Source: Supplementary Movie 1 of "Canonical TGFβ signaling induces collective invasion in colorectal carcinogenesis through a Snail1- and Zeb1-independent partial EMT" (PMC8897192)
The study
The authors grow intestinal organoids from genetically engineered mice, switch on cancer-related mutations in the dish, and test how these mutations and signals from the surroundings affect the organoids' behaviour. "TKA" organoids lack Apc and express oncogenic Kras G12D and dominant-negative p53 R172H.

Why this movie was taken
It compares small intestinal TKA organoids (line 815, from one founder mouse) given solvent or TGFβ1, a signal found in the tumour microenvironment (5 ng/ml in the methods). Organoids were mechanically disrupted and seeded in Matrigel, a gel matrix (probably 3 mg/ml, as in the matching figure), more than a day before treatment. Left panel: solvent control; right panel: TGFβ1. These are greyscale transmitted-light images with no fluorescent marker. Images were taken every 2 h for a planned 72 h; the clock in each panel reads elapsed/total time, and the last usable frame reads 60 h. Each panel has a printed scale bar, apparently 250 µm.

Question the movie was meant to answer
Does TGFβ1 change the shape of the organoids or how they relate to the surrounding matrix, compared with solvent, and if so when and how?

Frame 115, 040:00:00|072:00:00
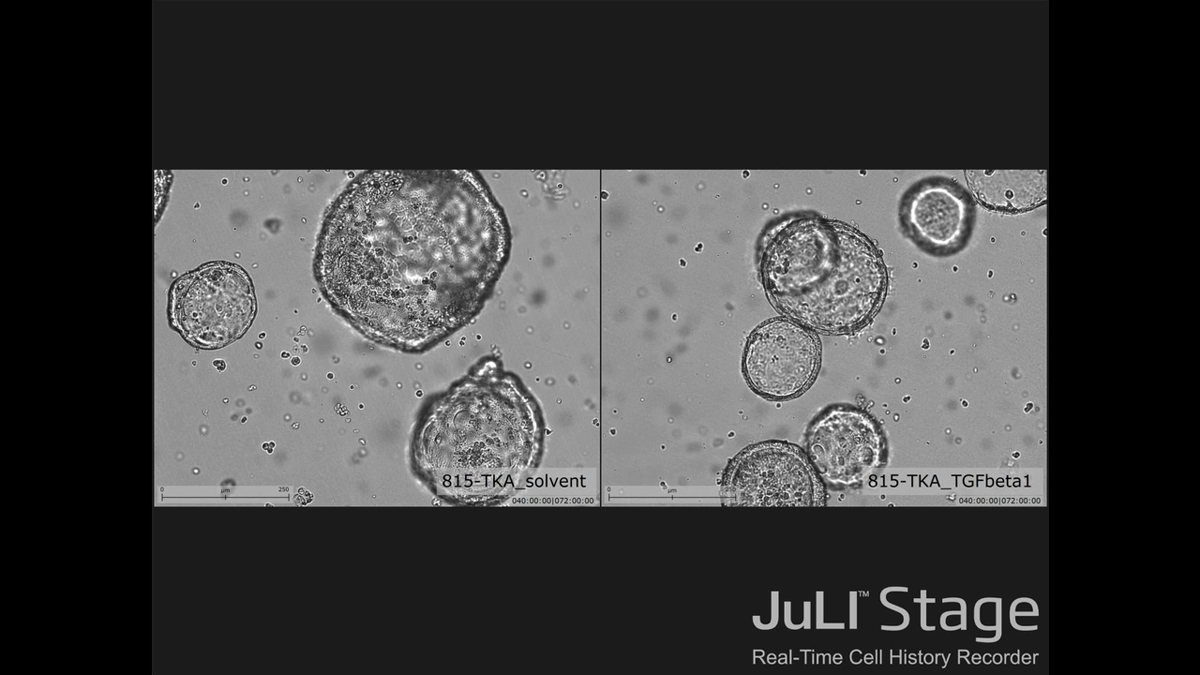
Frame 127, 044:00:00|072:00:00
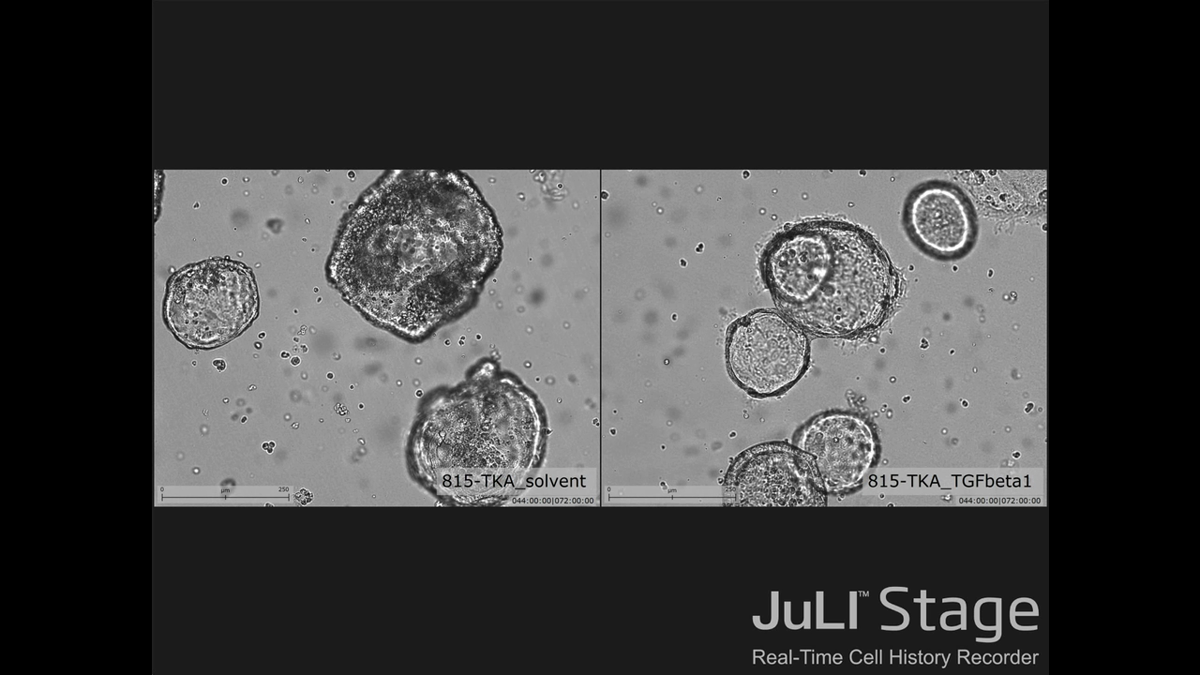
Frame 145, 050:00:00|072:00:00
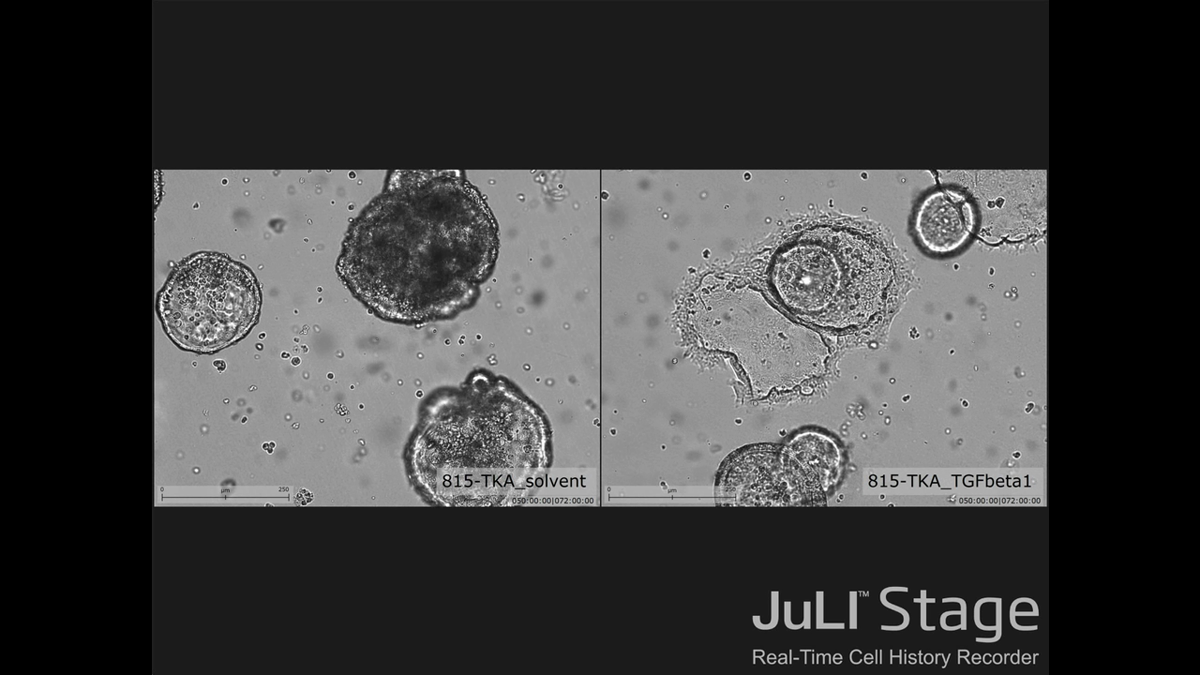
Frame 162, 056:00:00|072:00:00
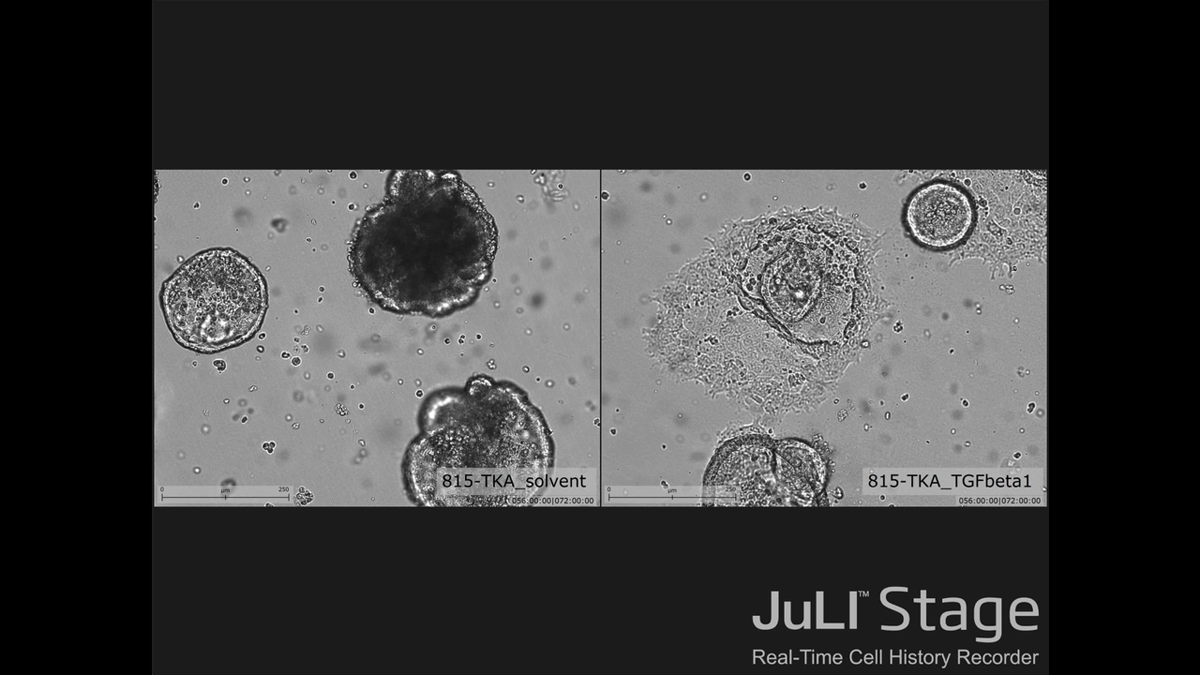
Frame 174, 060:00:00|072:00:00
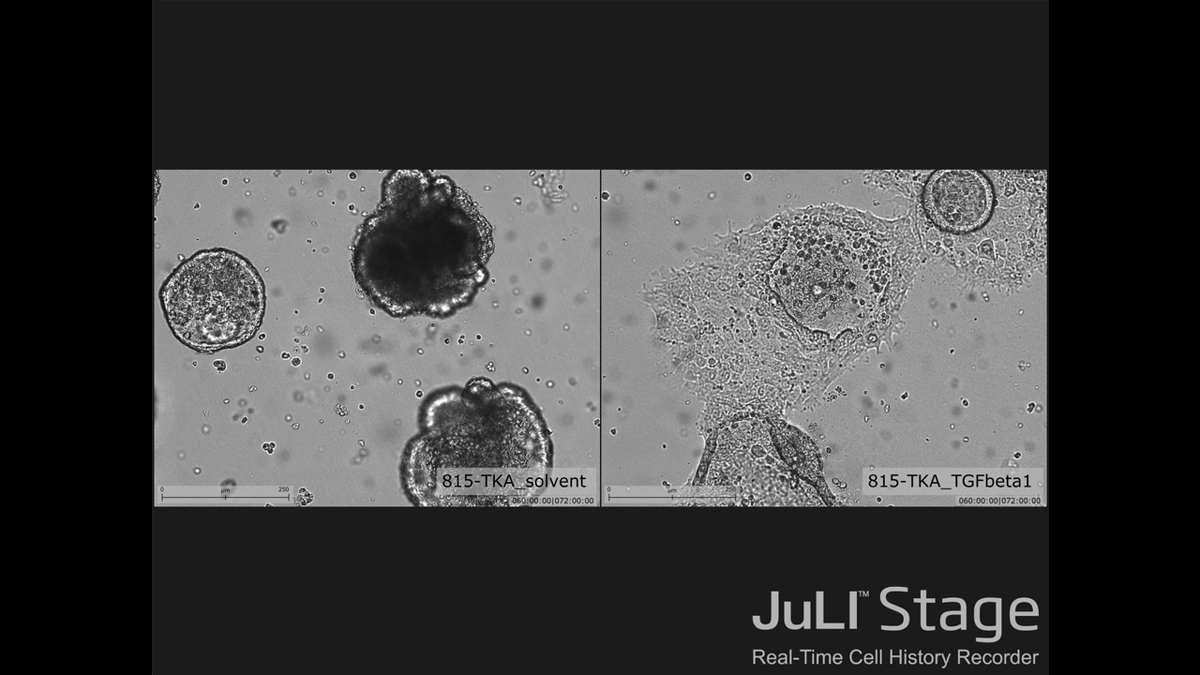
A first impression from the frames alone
Treated cysts open into one cohesive sheet in sequence, apparently pulling neighbours in before or at contact. Seen: the large cyst is fringed by 44 h, its lower neighbour flattens by 48-50 h, and the bottom pair is fringed by 54-56 h. At 58-60 h the pair tapers toward the sheet as the two meet. Gel granules move toward the spreading organoids while the sheet edge advances. Known: contractile cells in fibrous or viscoelastic gels can deform the matrix and draw neighbours over long distances. Inference: one spread organoid may mechanically recruit the next, so the staggered timing may partly be a relay rather than independent TGFβ1 delays. The resistant upper cyst shows that proximity alone is not enough.

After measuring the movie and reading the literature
Spreading tumour organoids tug gel; relay unproven
In one field, mouse gut-tumour organoids given TGFβ1 flatten one after another while the gel around them shifts by tens of micrometres, but nothing here shows that one spreading organoid triggers or pulls in the next.

The claim that one spread organoid recruits the next could not be tested: that needs controlled spacing, gel beads and a force block, and the paper has only this one movie. What can be tested gives a mixed answer.

Under TGFβ1 these tumour organoids stop being hollow balls and pour out as flat, cohesive skirts; in solvent they stay closed. Opening is staggered. A clear onset is visible in 4 of 7 organoids: corner at about 24-28 h, large cyst at 40-44 h, lower neighbour at 44-46 h, bottom-left at 54 h. The sequence therefore starts well before the 44 h given. The corner organoid even re-rounds at 40 h before spreading again. The last new image is 60 h.

The gel really moves. Median granule steps in solvent never exceed 1.79 µm per 2 h; under TGFβ1 they exceed that in 0 of 10 steps before 20 h and in 19 of 20 afterwards, with bursts of 5-8 µm and a reversal at 42-44 h. But direction does not support simple convergence. Of 35 granules followed from 44 to 60 h, 12 moved toward the sheet and 14 away; on the left 10 of 12 moved toward it, on the right 14 of 23 moved away, up and right. Either several organoids pull, including the corner one, or part of the gel slid. A shrinking solvent cyst also draws nearby gel in, more weakly.

Evidence that the bottom pair is pulled in is thin. One granule above it moved toward the sheet at 48-52 h, yet the rim held still until about 50 h and advanced about 16 µm by 54 h, when its own fringe was visible. The same organoid had pointed at a smooth neighbour at 24-34 h while 3 of 3 checked corridor granules moved 5 µm or less, close to the reader's own refutation condition. The upper cyst, touching the corner sheet, never opened.

I infer that height above the plate and individual response times explain the stagger most simply. The paper reports base-restricted sheets, dilute Matrigel for uniform switching and matrix contraction, measured in collagen; the figures I opened show no per-organoid timing or neighbour effect. Traction and preferential migration between two spheroids are already published in collagen.

Verdict: sequential opening and long-range gel movement are seen in one field; cause is untested, and the relay is neither shown nor excluded.

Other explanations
1. Mechanical relay (the reader's reading), about 12%. Needs onset versus spacing, gel strain before onset and a force block: none can be run here. FOR: gel motion from 20 h precedes three later openings; one corridor granule moves toward the sheet at 48-52 h before the pair's fringe. AGAINST: the rim did not follow gel about 20 µm away until 52-54 h; the cyst nearest the corner sheet never opened; earlier pointing without corridor motion (3 of 3 granules); 14 of 35 granules move away from the sheet.
2. Soluble or contact cue from a spread neighbour (for example fibronectin), about 8%. FOR: same order and sheet-facing fringe. AGAINST: all bathe in 5 ng/ml TGFβ1; no direct evidence.
3. Passive gel inflow as cysts lose lumen, about 30% that it contributes materially. FOR: near the shrinking solvent cyst gel also moves in (22 of 105 granules over 5 µm; median 9.3 µm at 150-225 µm). AGAINST: TGFβ1 motion reaches farther, in jumps with reversal.
4. Settling, medium change or sliding of the whole gel, about 25% contributing to bursts. FOR: 36-38 h and 48-50 h are largely rightward shifts; right-side gel leaves the sheet; medium refreshed every 48 h. AGAINST: motion varies across the field; 3 of 3 checked corridor granules stayed still at 18-34 h.
5. Stage drift or focus as main cause, under 5%: solvent steps stay at or under 1.79 µm and TGFβ1 granules move in different directions.

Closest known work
PMC4896628 (opened at passages), nearest: CT26 spheroids in collagen pull matrix in while expanding, contraction precedes invasion, and with two nearby spheroids cells migrate mainly across the area between them. Same: traction and bridging between neighbours. Left as new here: only the setting (TGFβ1-treated gut organoids opening from cysts in dilute Matrigel) and the staggered timing.
PMC8897192 (source, opened): sheets and ECM contraction, no neighbour effect found.
PMC7192581 (opened at passages): spheroid contractility from collagen displacement.
PMC6834294 (opened at passages): contractility makes soft Matrigel creep and form networks; 2D layers.
PMC3972096 (opened at passages): breast structures pull collagen; duct-like structures tend to join neighbours.
Abstract only: PMC11069407 (far-field gel moves inward before invasion, surface tension); PMC4495419 (TGFβ-induced EMT, contractility and matrix deformation in A549); PMC13738475 (force oscillations propagating between neighbouring cells).

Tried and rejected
Distance masks in a check also enclosed granules, so the inward-by-distance numbers were not used. Median-drift subtraction hides a real whole-field shift; raw tracks were used. Affine divergence is noisy after 50 h and is also slightly negative in solvent once its cyst shrinks, so it is not specific. Corridor tracking without back-check picked up organoid texture; the back-checked rerun kept 3 corridor granules at 18-34 h and 2 at 44-50 h, and those 2, at the left, moved only about 6 µm sideways, so the 20-45 µm corridor movement rests on one granule. Relay by distance order works only if the nearest organoid (upper cyst) is dropped; no onset statistics attempted.

